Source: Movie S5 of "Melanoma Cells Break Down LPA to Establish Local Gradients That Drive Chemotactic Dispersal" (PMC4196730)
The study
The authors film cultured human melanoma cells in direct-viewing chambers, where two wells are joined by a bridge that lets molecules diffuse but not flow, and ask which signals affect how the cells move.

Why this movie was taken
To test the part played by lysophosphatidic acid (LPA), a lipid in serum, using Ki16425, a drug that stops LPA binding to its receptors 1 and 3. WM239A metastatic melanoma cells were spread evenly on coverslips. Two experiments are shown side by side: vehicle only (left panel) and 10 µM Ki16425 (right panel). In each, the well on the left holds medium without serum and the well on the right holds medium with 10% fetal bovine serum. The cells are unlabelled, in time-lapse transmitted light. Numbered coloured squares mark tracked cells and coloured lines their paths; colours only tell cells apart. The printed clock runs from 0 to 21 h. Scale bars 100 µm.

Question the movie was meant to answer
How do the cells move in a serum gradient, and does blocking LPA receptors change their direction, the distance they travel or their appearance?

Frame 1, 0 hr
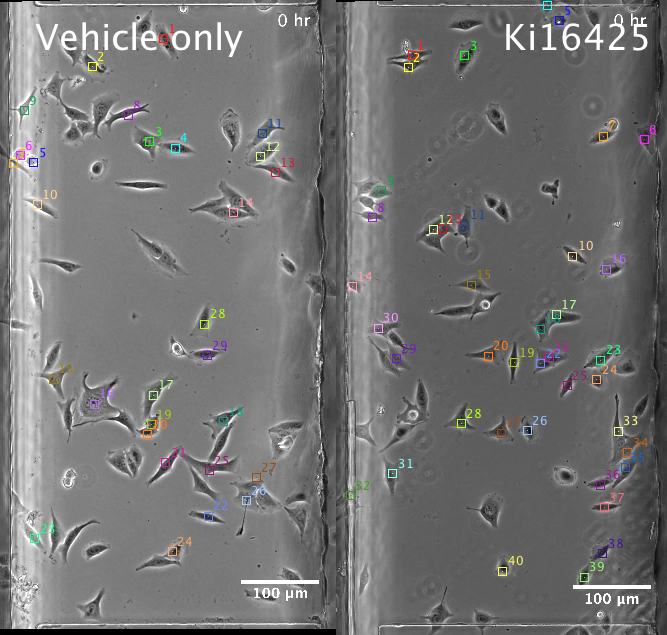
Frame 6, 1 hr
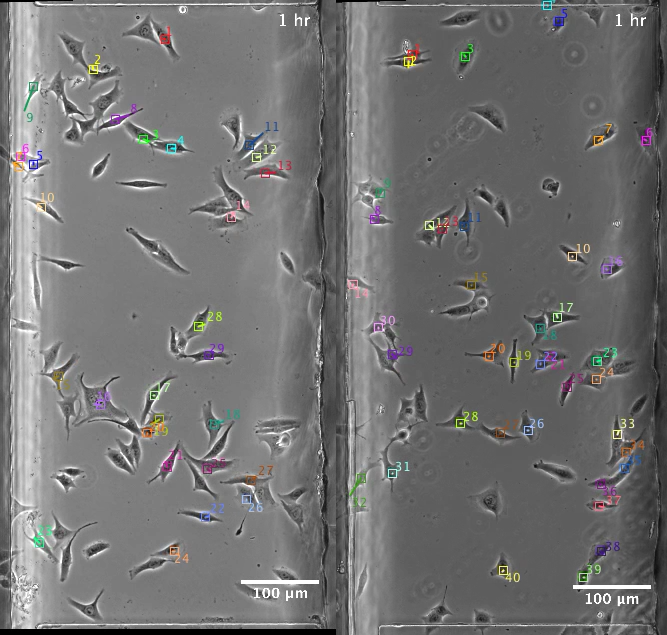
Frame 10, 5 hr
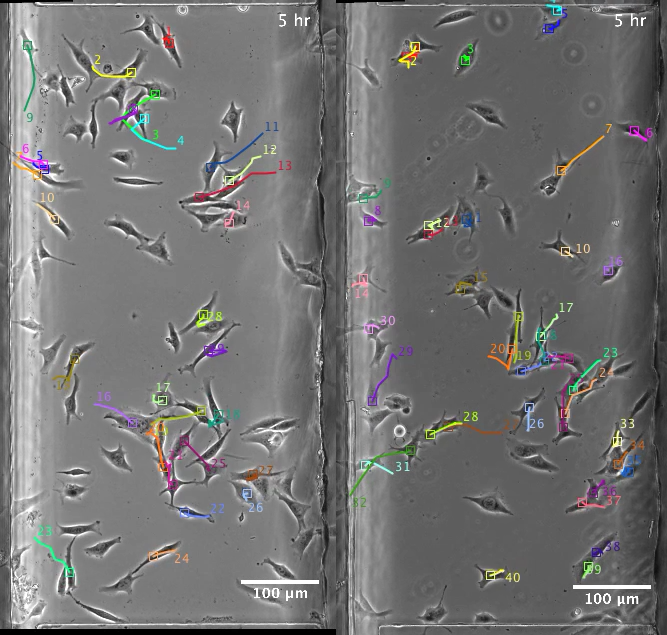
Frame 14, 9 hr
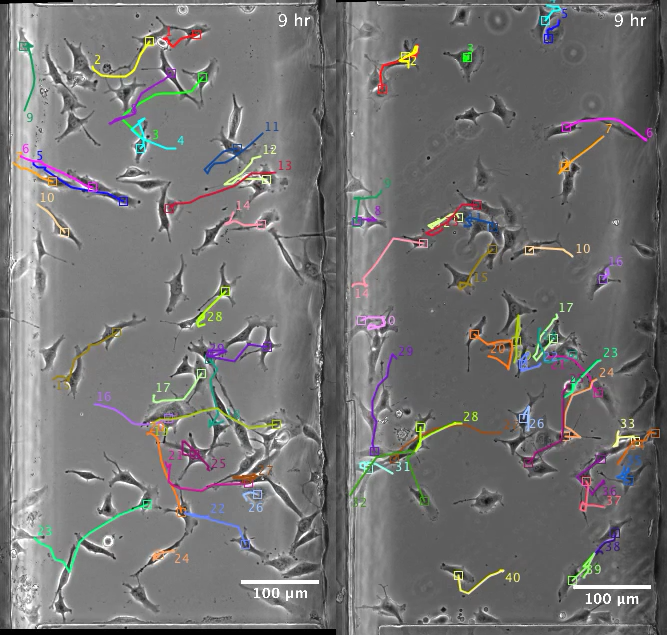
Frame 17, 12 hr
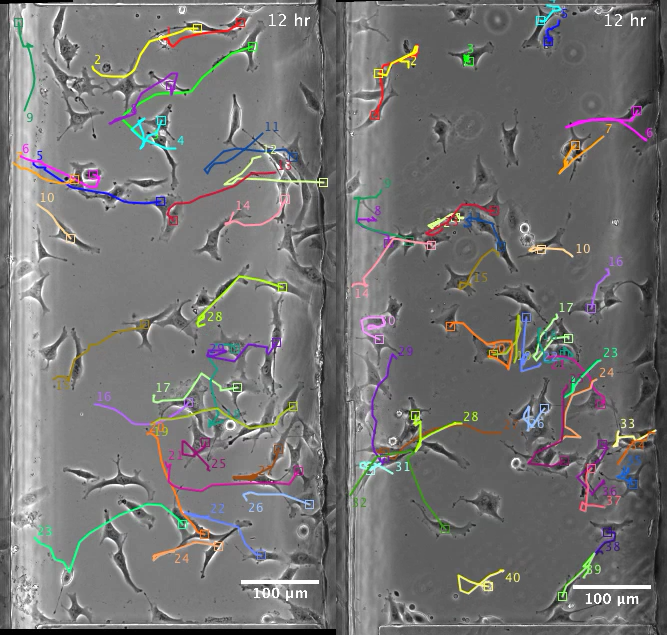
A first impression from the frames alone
Before steering toward serum, untreated cells tend to converge on the middle of the bridge. Seen: by 5 h the cells moving toward serum (2, 5, 6, 10, 16, 19, 23) start mostly in the serum-free half, whereas 11, 12, 13, 22, 24 and others nearer serum go the other way. My earlier notes treated these as cancelling random headings, but they are sorted by position. Inference: serum-side cells may sit where receptors are saturated, or prefer an intermediate concentration, while serum-free-side cells already read a usable slope. A trivial boundary effect is also possible, because cells near an edge have more room to move inward.

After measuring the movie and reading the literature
Early cell direction depends on starting position
In one untreated chamber, all 16 tracked melanoma cells that began in the serum-free half moved toward serum in the first five hours, while 8 of 13 that began in the serum half moved away and the other 5 barely moved; cells left untracked showed this only weakly, and 26 of the 29 tracked cells then went toward serum.

Missing tests first: there is one vehicle chamber, no timed serum-free or uniform-serum control, no blind retracking and no gradient map. Fig 2C offers only a final serum-free image.

Within that limit, the observation is real for the tracked cells. The chamber does not drift. All 16 tracked cells starting in the serum-free half end the first five hours closer to serum, by 25 um on average. Of 13 starting in the serum half, none moves more than 5 um toward serum, eight move away and five barely move. The dependence on start position (rho -0.82) survives removal of the edge zones and merging of touching neighbours. In the next five hours, 15 of 16 and 11 of 13 move toward serum; four right-half cells visibly turn back, but cell 13 keeps moving away.

Several measurements speak against a general convergence. Untracked cells, paired by hand and unblinded, show no net bias on the left (+0.5 um; six of 23 move away) and a small one on the right (-5 um, p=0.21), although there 11 move away and 2 toward. The authors tracked only cells that moved more than one cell length, so the tracked set exaggerates the effect. One touching trio carries much of the backward movement; without it the right-half mean is about -14 um. Mid-bridge cell density rises in both panels.

Among 40 tracked Ki16425 cells position does not matter, which argues against tracking rules or room to move as the whole cause. Yet right-half cells there also lean away from serum (-9 um, p=0.03), so the backward part is not clearly due to LPA receptors.

The most economical reading is delayed sensing on the serum side. Susanto 2017, same line and chamber, found that high LPA delays chemotaxis and modelled source-side cells as saturated until LPA is degraded. This is inference here: no concentration was measured. It covers early steering on the left and late steering on the right, not backward movement. Chance among five groups, selection and a true sign change at high serum stay open; preference for an intermediate level is not shown.

The source paper prints the tracks (Fig 2D) but its example window is 6-12 h and its spider plots discard position (Fig 5A; Fig S2). I found no report of this start-position split in a serum gradient. A cheap next step is to rescore, blind, the first six hours of replicate films.

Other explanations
1) True down-gradient movement at high serum (intermediate optimum, repellent component, other LPA receptor), about 17%. For: tracked right half 0 toward/8 away, untracked 2/11. Against: one chamber; 5 backward groups; untracked mean not different from zero (p=0.21); lean persists in Ki16425, so LPAR1/3 are not shown to be needed. Missing tests: replicates, uniform serum, concentration series.
2) Selection of tracks plus room to move, about 20%. For: only cells moving >1 cell length were tracked; untracked cells show much less. Against: edge zones can be removed; Ki16425 panel, same tracking rules, shows no position dependence; Susanto 2017 found no edge-driven direction in serum-free or Ki16425 chambers.
3) Transient non-monotonic attractant on the thin bridge (carry-over or autotaxin), about 8%. For: would give a fading convergence. Against: unmeasured; dye gradients are linear in the narrow bridge; uniform-serum bridges act as LPA sinks and cells go outward.
4) Chance or contact-guided groups in one field, about 5% for position dependence overall, larger for the backward part alone.
5) Drift or splicing: excluded.

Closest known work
Nearest: PMC5665449 (opened; Susanto 2017). Same line and chamber; high LPA delays chemotaxis and source-side cells are modelled as saturated. Differs: imposed-gradient data averaged over position, delay not reversal; left/right split only in uniform serum, where cells go OUTWARD. Left as new: start-position split in measured cells in a serum gradient, with 8/13 right-half tracked cells going away.
PMC3001854 (opened): chamber; 1 h allowed for gradient, roughly stable 24 h; no position-dependent direction in passages read.
PMC5095226 (opened): saturation and crowding models on uniform-serum melanoma data, 10 h steps.
PMC3237609 (abstract; opening gave only the header): LPA and serum inhibit B16 transwell migration via LPA5.
PMC7066204, PMC4794234 (search openings only): saturation and depletion theory.

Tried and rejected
Automatic square tracking (locked to number labels; first try gave no output). Drift. Pure edge effect (edge zones excluded). Texture density as independent proof (same rise in Ki16425). Treating every tracked cell as independent (groups merged). Replication in S3 (no suitable cells).

